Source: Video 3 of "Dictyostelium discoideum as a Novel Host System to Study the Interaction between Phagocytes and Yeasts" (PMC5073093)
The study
The authors co-cultivate the social amoeba Dictyostelium discoideum, a phagocyte, with different strains of Saccharomyces cerevisiae and with Candida species, and ask which yeast and host factors influence the interaction.

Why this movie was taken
It is one of three movies, each with a different S. cerevisiae strain (a laboratory strain, a bloodstream isolate, and Baker's yeast). Here, axenic wild-type AX2 amoebae are mixed with Baker's yeast, a wild-type isolate from a local bakery, at about 3 yeast cells per amoeba. The cells are submerged in AXoM (HL5 medium without glucose and maltose) in a 24-well plate at 22°C. Single panel, transmitted light, 20x objective; no stain or fluorescent marker is described. One image was taken per minute for about 4–5 h; the file contains repeated frames. No clock or scale bar is known.

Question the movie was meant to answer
How do the amoebae and the Baker's yeast cells behave and interact over several hours in submerged culture?

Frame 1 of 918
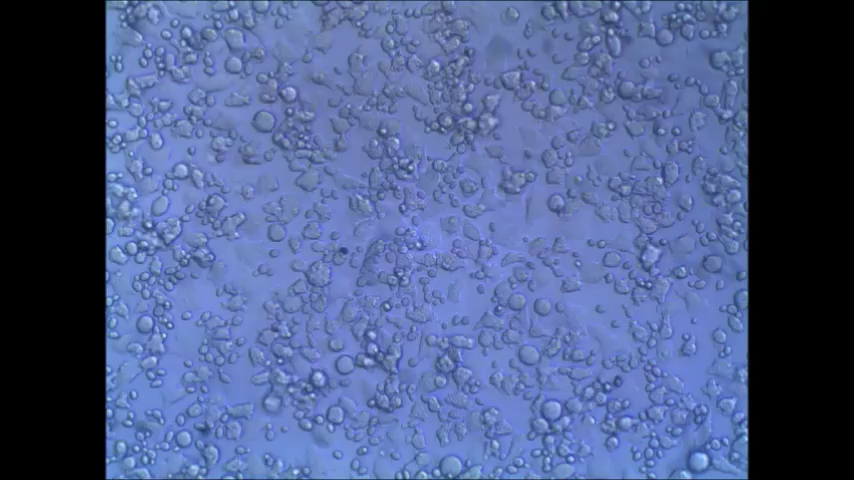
Two eukaryotes share this well, a hunter and a potential meal. The Dictyostelium amoebae are the larger, granular cells, many flattened and angular with short projections, as expected of cells that have settled on the plastic and are crawling by actin-driven protrusion. Baker's yeast are the small, smooth, refractile ovals, rigid because of their glucan, mannan and chitin wall; some sit in pairs or small clusters, probably mother cells with buds or cells that have stuck together.

In other work, an amoeba that binds a particle extends an actin-rich cup around it, seals it into a phagosome, acidifies and digests the contents, and expels the residue. Yeast are large prey, but axenic strains, which lack the Ras regulator NF1, swallow budding yeast readily, whereas non-axenic wild isolates do so poorly (PMC4374526), so AX2 should be able to eat single yeast. A budded pair may be harder: Dictyostelium senses the concave neck of a two-lobed particle and changes its actin response there (PMC3022777). The medium lacks added glucose and maltose, which should restrain yeast growth, so the experiment can test whether amoebae bind, swallow, keep or release yeast, and whether yeast multiply anyway.

At the start the populations are already mixed and touching. Many yeast are free, while others crowd against amoebae, and a few amoebae contain or overlie round bodies; one frame cannot separate ingested yeast from attached yeast or vacuoles. The large, smooth round cells are probably rounded amoebae, either loosely attached or preparing to divide.

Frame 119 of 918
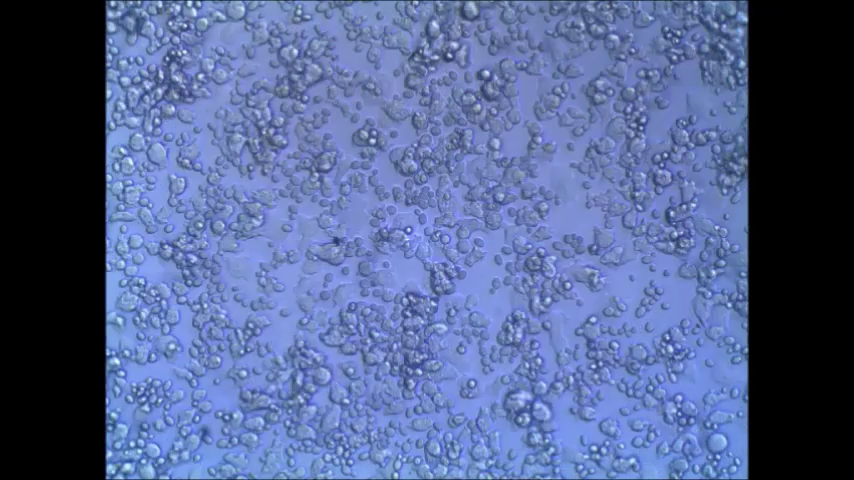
The amoebae are gathering yeast into mixed clumps, and adhesion appears to be outpacing uptake. Scattered cells have become dense knots of yeast and granular amoebae with cleared plastic between them. Amoebae probably drive much of this: as they crawl, yeast stick to their surface and are dragged into neighbours, while yeast-to-yeast adhesion may hold the knots together. Bright bodies lie in or on several amoebae, but I cannot follow any one yeast from contact through cup closure, so ingestion remains unproven. Many yeast are still free.

Yeast also look more numerous, mostly early on. If the file spans about 4–5 h, this interval is only some 30–40 minutes, too short for much budding at 22°C, so settling from the medium or transport by amoebae is more likely than growth.

The earlier suggestion that the large round cells were preparing to divide now looks weak: several stayed round, almost in place and undivided for much of this interval. One later became pear-shaped, perhaps starting to spread again.

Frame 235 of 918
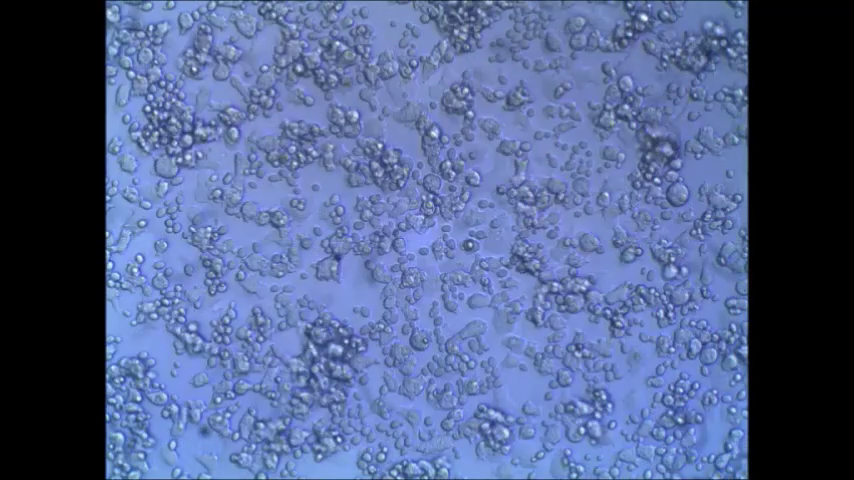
The mixed clumps are coarsening: over roughly another 30-40 minutes, small knots have given way to fewer, thicker aggregates of yeast and amoebae separated by wider bare plastic. The largest are now piled several cells deep. The knots behave differently. One beside the upper left margin stays almost in place and becomes a grape-like mass of yeast, while loose groups lower down shift and pack into a larger heap within minutes.

Amoeboid traction probably supplies the movement, and sticky contacts between yeast, and between yeast and amoebae, keep what collides. Starvation-induced aggregation is less likely, since the medium still contains peptides, the time is short, and I see no streams of elongated amoebae.

Many single yeast remain between the clumps, with flattened amoebae crawling among them, so binding has not cleared the prey. No complete engulfment can be followed, and stacking now hides any uptake or budding inside the heaps. The yeasts' brief darkening midway is a focus shift.

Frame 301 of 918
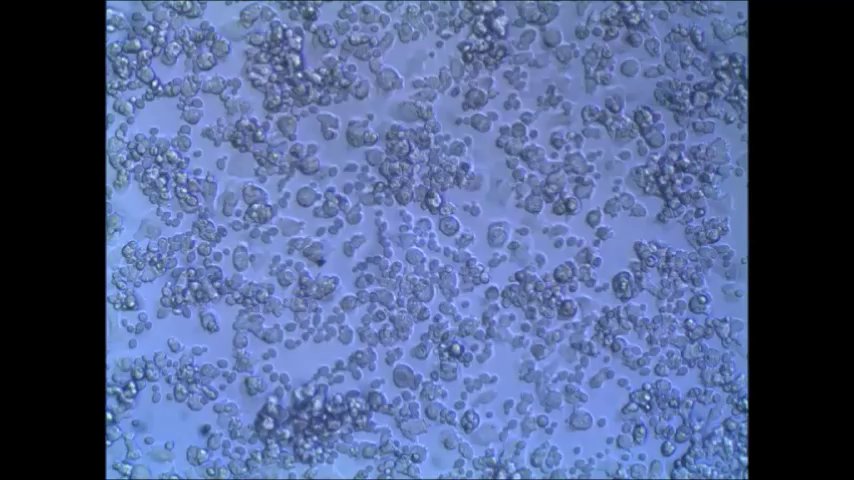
The clumps are being remodelled rather than simply growing: over roughly 20 minutes, cells in them separate, regroup and travel. The big lower-left heap first loosens into a broad, ragged field. It then packs into a compact mound and shifts several amoeba widths toward the lower edge, leaving barer plastic behind. Neighbouring groups do not all follow it, so uniform drift is unlikely; amoebae in and under the heap are probably hauling it.

Near the centre, smaller knots merge into a broad rosette that persists. The grape-like yeast mass at upper left breaks into looser groups, so my earlier picture of steady coarsening was too simple. Adhesion is evidently strong enough to carry yeast along, yet weak enough to give way under pulling.

Several rounded amoebae show bright or ringed bodies within their outline. These could be swallowed yeast, vacuoles or yeast lying on top; I can follow no cup closing. Plenty of single yeast remain, with no clear depletion.

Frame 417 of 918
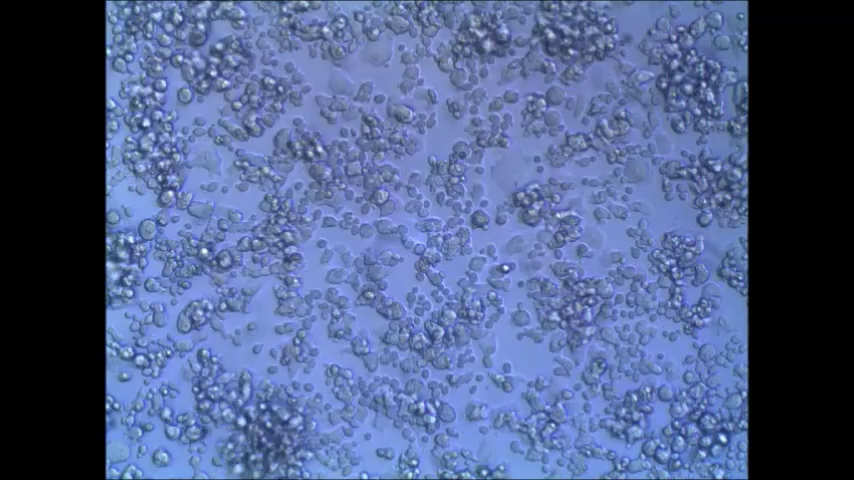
The amoebae and yeast now keep exchanging between clumps: over roughly 30-40 minutes some aggregates fall apart while others assemble, so adhesion looks reversible for many cells. The central rosette, which I said persisted, breaks into small groups early on. A compact knot then gathers right of centre and later loosens, while denser heaps have built up along the upper and right edges. The lower-left heap is the exception. It rounds up, stays cohesive and creeps slowly left and downward, then gains a ragged arm of cells on its upper side.

A larger heap probably survives because each cell has more sticky neighbours, while amoebae pulling in different directions can tear a small one apart. Several very thin, widely spread amoebae lie on plastic between the clumps, with little obvious yeast attached, so not every amoeba is held in an aggregate.

Single yeast remain plentiful and no engulfment can be followed. Focus changes and stacking make counts unreliable, so I cannot judge yeast growth or killing.

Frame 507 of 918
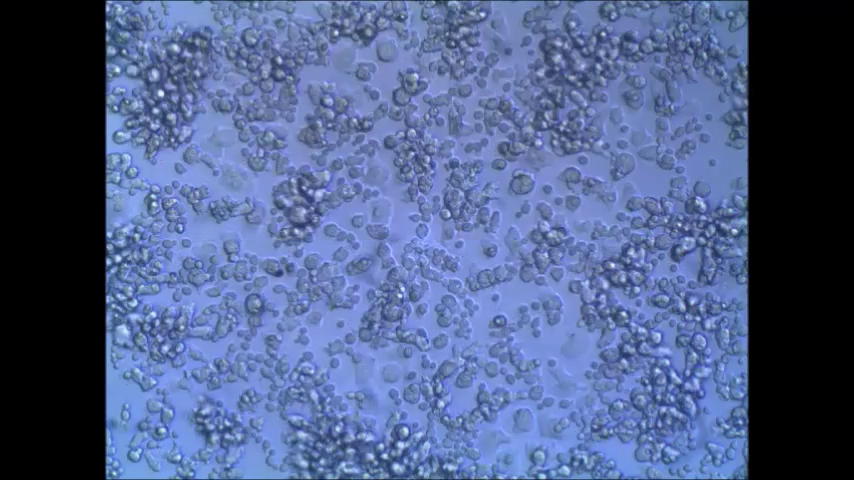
The cells keep cycling through shared aggregates, and even the largest clump does not hold its form. Over roughly 25 minutes, the lower-left heap that I called the cohesive exception loosens within about five minutes. Its remaining dense part then slips against the lower edge of the field and shrinks from view. Some of it therefore probably crawled out of the field instead of dispersing. A broad heap and a smaller knot later occupy the lower edge, though I cannot tell whether they contain the same cells. My idea that size protects a heap is weakened by the loosening, but not disproved.

Left of centre, a loose group tightens late in the interval into a compact rosette with large amoebae among smaller bodies, while a denser heap gathers at upper left. Amoebae pulling on weakly adherent neighbours probably both build and break these groups, and yeast-yeast sticking may contribute.

Near the rosette, one large amoeba stays round for several minutes and then shows a ringed inner body. This could be a swallowed yeast or a vacuole; I see no cup closing. Thin amoebae still spread over bare plastic, and single yeast show no clear depletion.

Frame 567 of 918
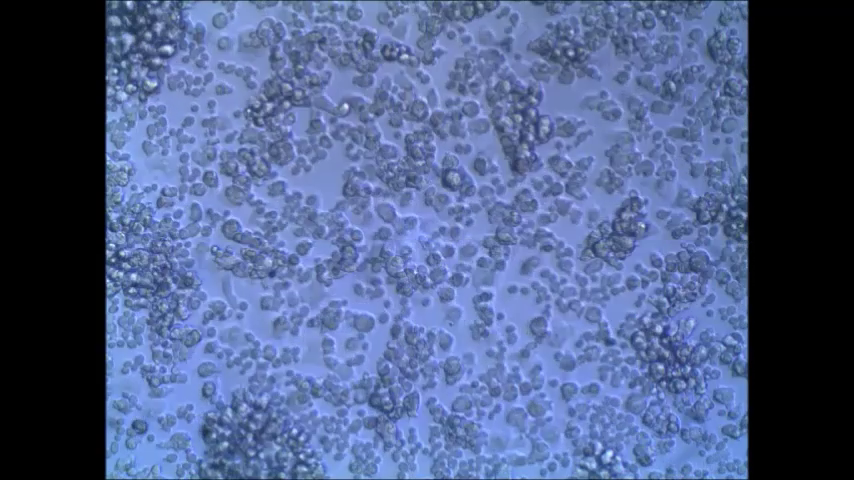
The aggregates sort into two behaviours over roughly 15-20 minutes: interior knots keep dissolving and re-forming, while heaps near the margins keep their identity but travel. The rosette left of centre stretches into loose strings of cells within the first few minutes. Later, compact knots of bright bodies and amoebae gather right of centre. The upper-left heap draws back toward the corner while the lower heap moves left and rounds up; these differing directions again favour amoeboid hauling over bulk drift.

Bare plastic in the interior still carries many single or paired small cells. Loosening groups probably shed some of them, and budding may contribute over the hours, but focus changes leave no clear rise in their number here. Prey clearly remain abundant. Several rounded amoebae appear lumpy, with bodies in or on them, yet no cup closure can be followed.

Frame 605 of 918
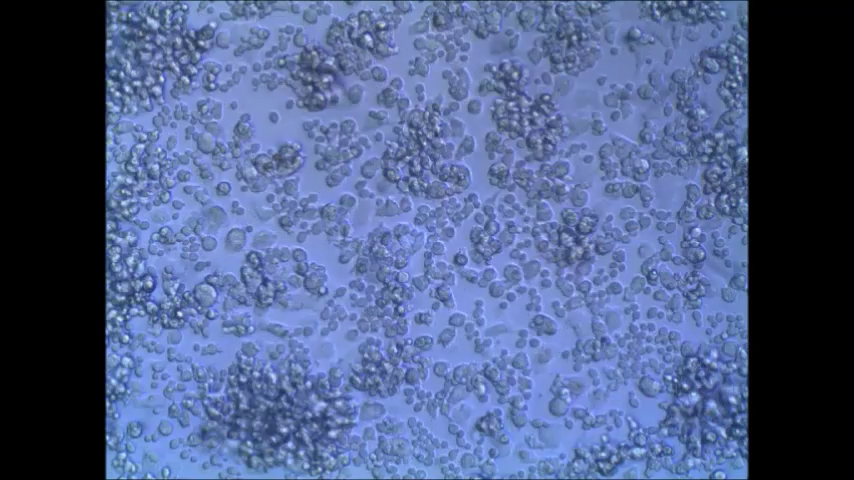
Amoebae and yeast re-condense over roughly 10-15 minutes, with interior knots assembling as quickly as others come apart. The elongated group near the left margin contracts into a tight knot within the first few minutes, then opens into a loose cluster of large amoebae and small bodies. Meanwhile loose cells gather into denser clumps above and at the centre. The knot right of centre creeps inward.

Amoeboid pulling on weak contacts still explains this best, since the marginal heaps move in different directions: the lower heap broadens and moves inward, the lower-right one tightens and then shifts outward. The left-margin heap partly unravels, so even marginal heaps are not reliably stable, as I suggested last time.

As that heap loosens, a lumpy, ragged amoeba protrudes from its edge for several minutes. About one minute after it was last seen, a large, smooth round cell sits in nearly the same place, so this is probably the same amoeba drawing in its projections, though neighbours crowd it. Its lumps could be adherent or swallowed yeast; no cup closure is visible, and free yeast remain plentiful.

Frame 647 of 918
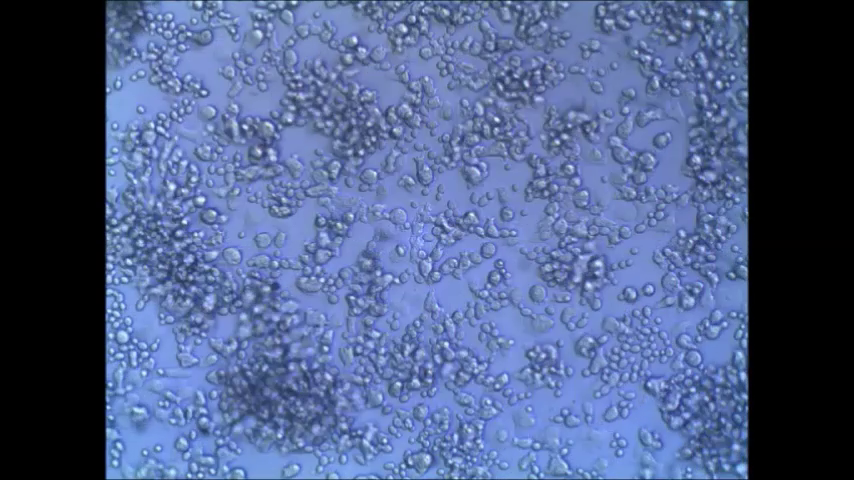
The left-side aggregates fuse into a larger mass over roughly 10-15 minutes. Two small knots left of centre draw together and join the left-margin heap, which spreads inward. The lower heap stays largely in place but raises a peak toward them, and a short bridge of cells joins the two by the end. The upper-left heap meanwhile withdraws into its corner, leaving short strings of small cells on the plastic, and two upper interior knots merge into a broad cluster. Amoebae probably pull the knots together, with sticky yeast surfaces holding what meets; these different directions again argue against bulk drift.

Toward the lower right, small oval cells lie in a flat, single-layered patch that changes little while other groups are rearranged. These are probably yeast that few amoebae are handling; they may have been shed from a heap or arisen by earlier budding, which I cannot distinguish.

The cells' temporary darkening early on is defocus, so it says nothing about killing. Single yeast remain plentiful, and I can follow no cup closure.

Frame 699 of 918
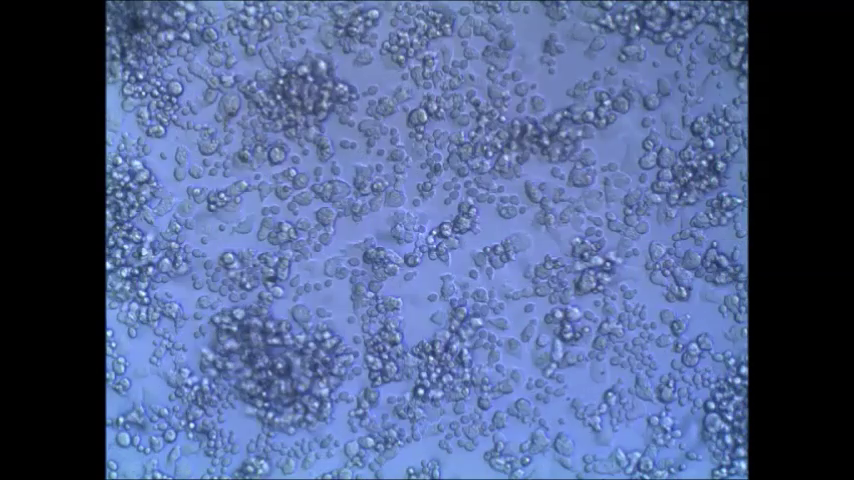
The left-side aggregate splits again over roughly 15 minutes, so last time's fusion was only a temporary contact. The link between the left-margin and lower heaps thins, partly re-forms, then gives way. The margin heap retreats outward, while the lower one draws into a steep, dark mound. The mound then loosens into two lobes with a lower flank of cells, and finally rounds up, leaving that flank as scattered small ovals. Amoebae pulling in opposing directions probably break the bridge, while contacts within each heap gather the remainder. The ovals left on the plastic look like yeast and directly support shedding as one source of the free prey, without ruling out budding.

Elsewhere, the broad upper-left interior cluster contracts into a compact rosette, while the knot right of it stretches into an irregular band. Contraction and stretching side by side again fit local traction better than bulk flow. Many single yeast persist, and no complete engulfment can be followed.

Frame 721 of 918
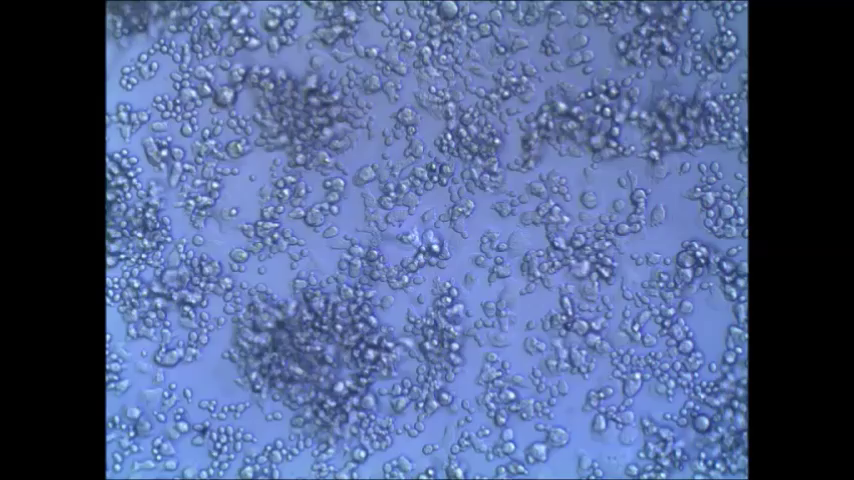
The lower-left mound recaptures neighbours and repacks within roughly 6-7 minutes, so a heap can regain cells about as fast as it sheds them. It first stretches and splits around a bay of bare plastic while touching the knot on its inner side. The bay then fills, and the mass rounds into a broader, thicker mound, with the inner knot again partly separated. Opposing amoeboid pulls probably opened the bay, and renewed contacts closed it.

The small ovals on the mound's outer flank, which I described as left behind, bunch into a grape-like group beside it. That ground is nearly bare by the end, so many were probably drawn back in; the shedding I reported was at least partly temporary.

The right-margin heap moves upward and almost joins the upper-right band, while the upper-left rosette loosens, tightens and broadens again. Stacking hides any uptake within the mounds; no cup closure can be followed, and single yeast remain abundant.

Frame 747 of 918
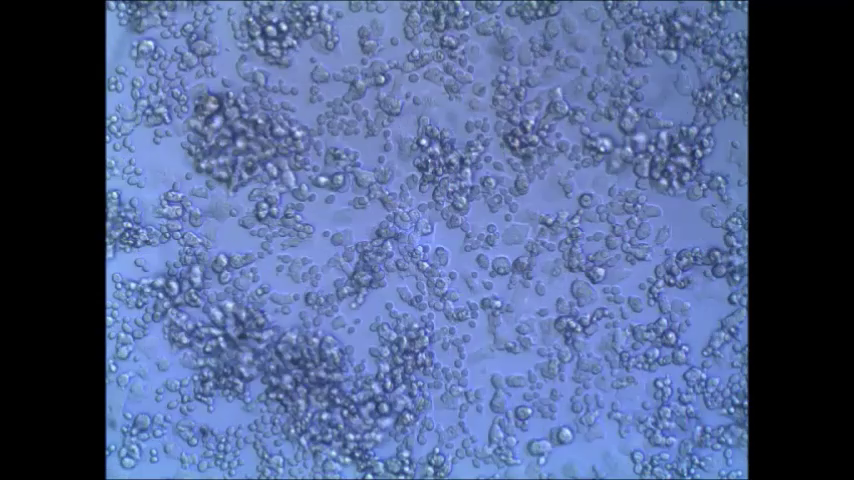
The lower-left mound, which had just repacked, is pulled open again over roughly 7-8 minutes, so compaction is only one phase of a continuing cycle. It first absorbs the inner knot, then stretches into a lobed arc facing bare plastic. Meanwhile the left-margin heap thins as its neighbours line up in a ragged band that ends up touching the arc's outer end. Amoebae probably hauled cells across, although I cannot trace individuals.

The right-margin heap and the upper-right band meet fully early on, then part: the band shrinks to smaller knots while the heap tightens. The upper-left rosette packs and moves outward, so again there is no common drift.

Right of centre, one amoeba gives the best candidate so far for attempted uptake. Small yeast-like bodies, probably the same pair, touch it for about five minutes. Then its edge curves partly around the bright one, and about a minute later the amoeba is rounded with that body inside or over its outline. This looks like a cup forming, and the delay shows that contact need not bring prompt uptake. Transmitted light cannot show whether a phagosome sealed, and small bodies still lie at the amoeba's rim. Free yeast remain plentiful.

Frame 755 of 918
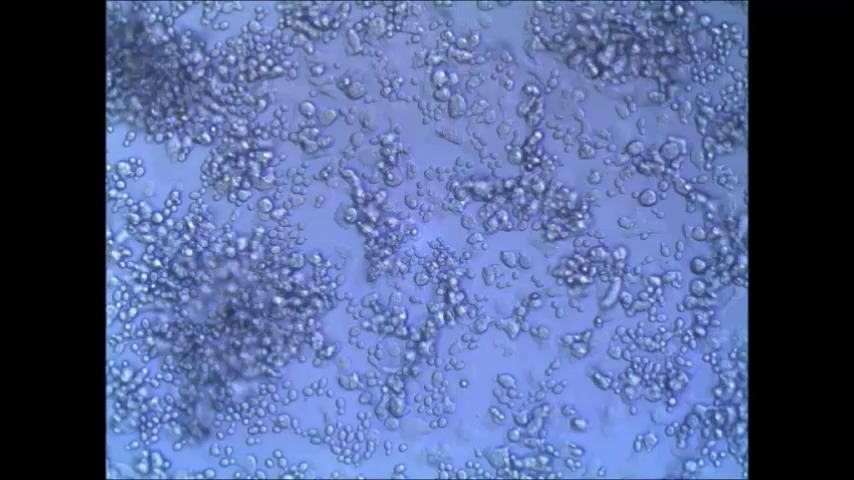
Amoebae keep pulling the lower-left aggregate apart at first, then the record breaks. Over about the first minute, the arc's inner arm thins into a separate cluster, while cells bridge two upper interior knots and the upper-left rosette holds its place. This is the same slow pull-and-stick remodelling as before. The rounded amoeba that seemed to embrace a yeast now has small bodies bulging at its rim, so completed uptake remains unproven.

Then, in what should be about one minute, nearly every cell and clump is replaced by a different arrangement. Crawling amoebae could not rearrange the whole field that fast, so a moved field, a disturbed plate or a pause in recording is far likelier. I cannot treat the new heaps as descendants of the old ones.

The new arrangement still shows the same kind of community: thick, mixed heaps at the left, in the upper-left corner and at the upper right, stringy amoeba-yeast groups between them, and abundant free yeast, some in doublets that may be budding. Yeast look especially dense around the left heap, but without continuity this shows neither growth nor release, and no sealed engulfment can be followed.

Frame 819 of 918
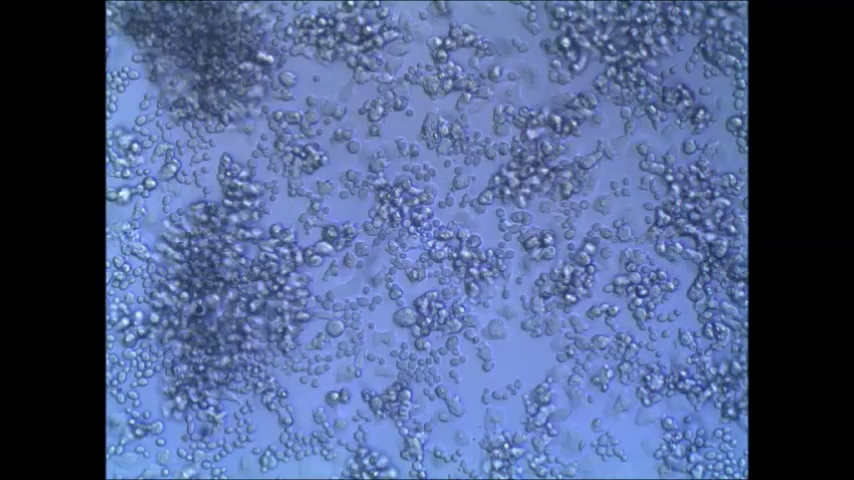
With continuity restored, the amoebae go on building and breaking bridges between heaps, so the cycle seen before the break continues. Over roughly 20 minutes, the left heap first tightens, while loose cells between it and the upper-left heap gather into small knots. Those knots merge into the left heap, which extends upward until only a narrow gap remains. The gap then widens again as the upper-left heap shifts inward and thickens, and small, smooth ovals are left strewn between them.

These ovals are probably yeast that lost their grip or were never bound. A similar single-layered patch beside the left heap's outer flank changes comparatively little while the heap reshapes, as expected if yeast are passive and amoebae supply the traction. Not every yeast within reach is being collected.

Near the centre, the band breaks up and new knots form, while the right-margin group thickens. Free yeast remain abundant; stacking and focus changes prevent counting, and no cup closure can be followed.

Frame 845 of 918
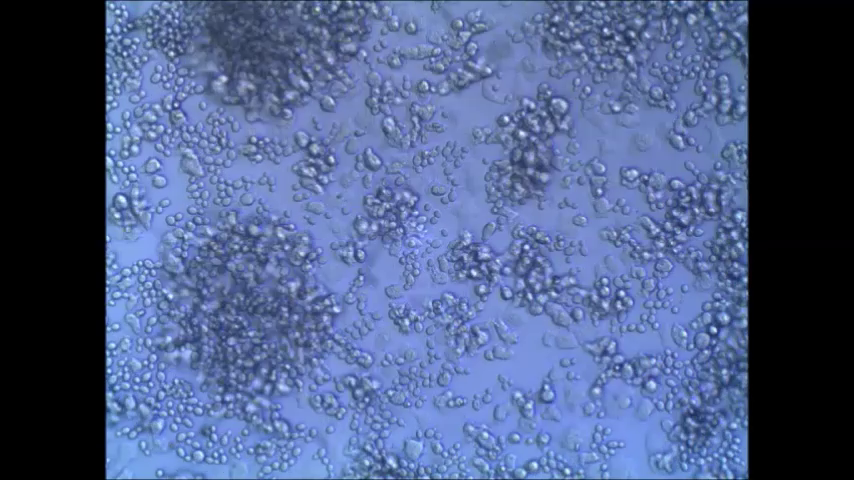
The amoebae round up and haul their heaps while many yeast are left on the plastic, so the aggregates behave as cohesive but leaky bodies. Over roughly 7-8 minutes, the left heap draws in its upward extension within the first few minutes, then broadens into a rounded mound. Inward pulling and cell-cell adhesion probably both favour this shape, though the mound could loosen again.

The upper-left heap meanwhile slides inward along the upper edge by several amoeba widths. Behind it, a grape-like bunch and a flat scatter of smooth ovals lie where the heap had been or had bordered. They are probably yeast that were shed or uncovered; either way, the moving heap did not carry everything with it. Many are in pairs, which could be buds or stuck neighbours.

Right of centre, a loose band contracts early into a compact column that holds, while a dense knot gathers at the lower right margin. Stacking hides uptake in all these heaps, and I can follow no cup closure.

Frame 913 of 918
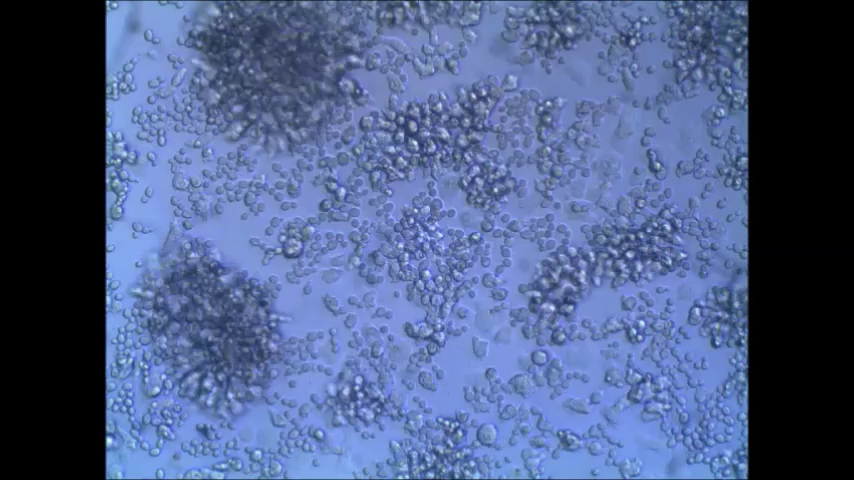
The heaps end the record still being torn open and repacked. Over roughly 20 minutes, the left heap extends upward, broadens again, then pinches into two lobes before drawing into a smaller, darker and probably steeper mound within the last few minutes. The upper-left heap advances inward, pulls back toward the edge, then partly returns.

Elongated cells fringe both heaps like bristles pointing outward. They are probably amoebae anchored among their neighbours, and if they pull in different directions, they could split a heap as readily as they tighten it. I see no long inward streams, so starvation aggregation remains less likely.

In the interior, small knots merge into thick bands above and right of centre. Smooth ovals stay strewn between the heaps, many in pairs, and a flat patch fills the lower right, so prey are far from cleared. Amoebae clearly gather and move yeast here, but I can follow no complete engulfment, and the break in recording prevents any overall judgement of yeast growth or killing.

